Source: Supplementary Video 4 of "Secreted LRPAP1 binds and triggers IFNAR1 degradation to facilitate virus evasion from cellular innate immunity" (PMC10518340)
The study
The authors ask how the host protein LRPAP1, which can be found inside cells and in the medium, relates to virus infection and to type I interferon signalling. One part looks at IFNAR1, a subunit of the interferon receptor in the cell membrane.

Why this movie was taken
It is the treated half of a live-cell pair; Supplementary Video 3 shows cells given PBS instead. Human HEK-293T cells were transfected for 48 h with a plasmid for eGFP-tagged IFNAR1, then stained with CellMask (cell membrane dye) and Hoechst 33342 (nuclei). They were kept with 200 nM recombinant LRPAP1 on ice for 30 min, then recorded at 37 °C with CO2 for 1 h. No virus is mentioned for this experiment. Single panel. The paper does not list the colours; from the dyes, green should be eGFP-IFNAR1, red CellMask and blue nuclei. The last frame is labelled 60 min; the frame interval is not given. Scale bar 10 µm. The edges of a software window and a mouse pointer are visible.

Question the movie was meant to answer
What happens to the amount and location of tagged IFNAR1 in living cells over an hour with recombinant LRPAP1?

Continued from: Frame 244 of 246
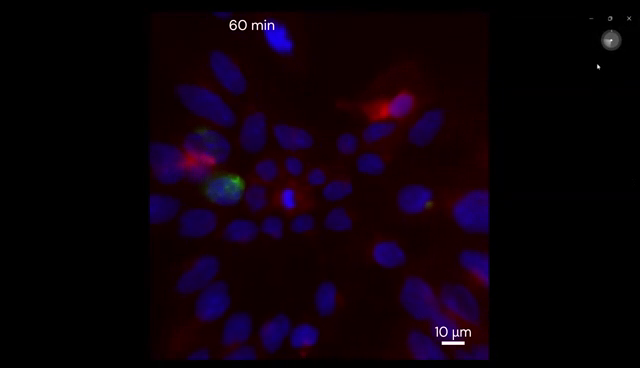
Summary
IFNAR1 reaches the plasma membrane through the ER and Golgi, pairs with IFNAR2 to bind interferon, and is removed by ubiquitin-driven endocytosis and lysosomal degradation. Ice lets added LRPAP1 bind while trafficking is nearly stopped; warming restarts it.

At 0 min two touching cells hold abundant tagged IFNAR1, and a distant cell has a small cluster beside its nucleus. Signal falls in ten steps, each a newly acquired image, so the plateaus between them say nothing about turnover. If evenly spaced, the eleven images are about six minutes apart. The upper cell loses roughly a fifth to a third of its remaining signal at each step and ends near a twentieth, its edge cap outlasting the haze over the nucleus. The lower cell starts saturated, falls similarly, then nearly levels off at about a sixth, with outer pool and mottled interior fading in proportion. The distant cluster fades early to a remnant that then barely changes and also glows in the CellMask channel, so it is probably largely autofluorescence. No receptor-filled vesicles are resolved, and Hoechst falls only about a tenth.

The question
Partly. Tagged IFNAR1 signal declines strongly over the hour in the paired cells, shown by frames 10, 52, 124, 173 and 244, without visible transfer from edge to vesicles, although small endosomes could be missed. PBS cells in the paired movie also fade, but keep roughly half to two-thirds of their unsaturated signal and their bright perinuclear clusters. The greater loss with LRPAP1 supports faster receptor removal, with some bleaching in both. It is not proof: there is one field each, starting patterns differ, exposure and display settings are not stated, saturation and black clipping distort amounts, and labels follow images only loosely. For comparison, interferon reduces IFNAR1 after 1 h and removes detectable receptor by 2 h in RPE1 cells (PMC5150223), slower than much of the fall here. Matched replicate fields with lysosome and proteasome inhibitors would test degradation.

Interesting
First, a probable metaphase cell keeps one compact chromosome bar, about 8 by 4 µm, from 0 to 60 min. Mitosis may be delayed by cold, light or Hoechst, or less likely by LRPAP1; strong blue light is known to prolong mitosis in other cells (PMC10620154). I am fairly sure it does not divide, but not why. Tubulin and histone reporters, with each factor omitted in turn, would test this.

Second, the two touching cells diverge: late on, the lower cell loses only a few percent per image while the upper still loses about a fifth. Uniform bleaching alone would not predict that, though clipping of dim signal exaggerates the difference. A slower internal pool or new synthesis could hold the lower cell up. I am moderately sure of the pattern. Surface-only labelling of IFNAR1, with ER, Golgi and lysosome markers and a synthesis inhibitor, would separate these.

Third, CellMask-rich membrane beside the pair advances about 6 µm onto the upper nucleus early on, draws back almost 5 µm in one step, then advances again late as a band about 16 µm long. A neighbour's process or a small cell could be moving over the pair. The back-and-forth movement is clear, its cause uncertain. Confocal stacks and a membrane-targeted protein would tell.

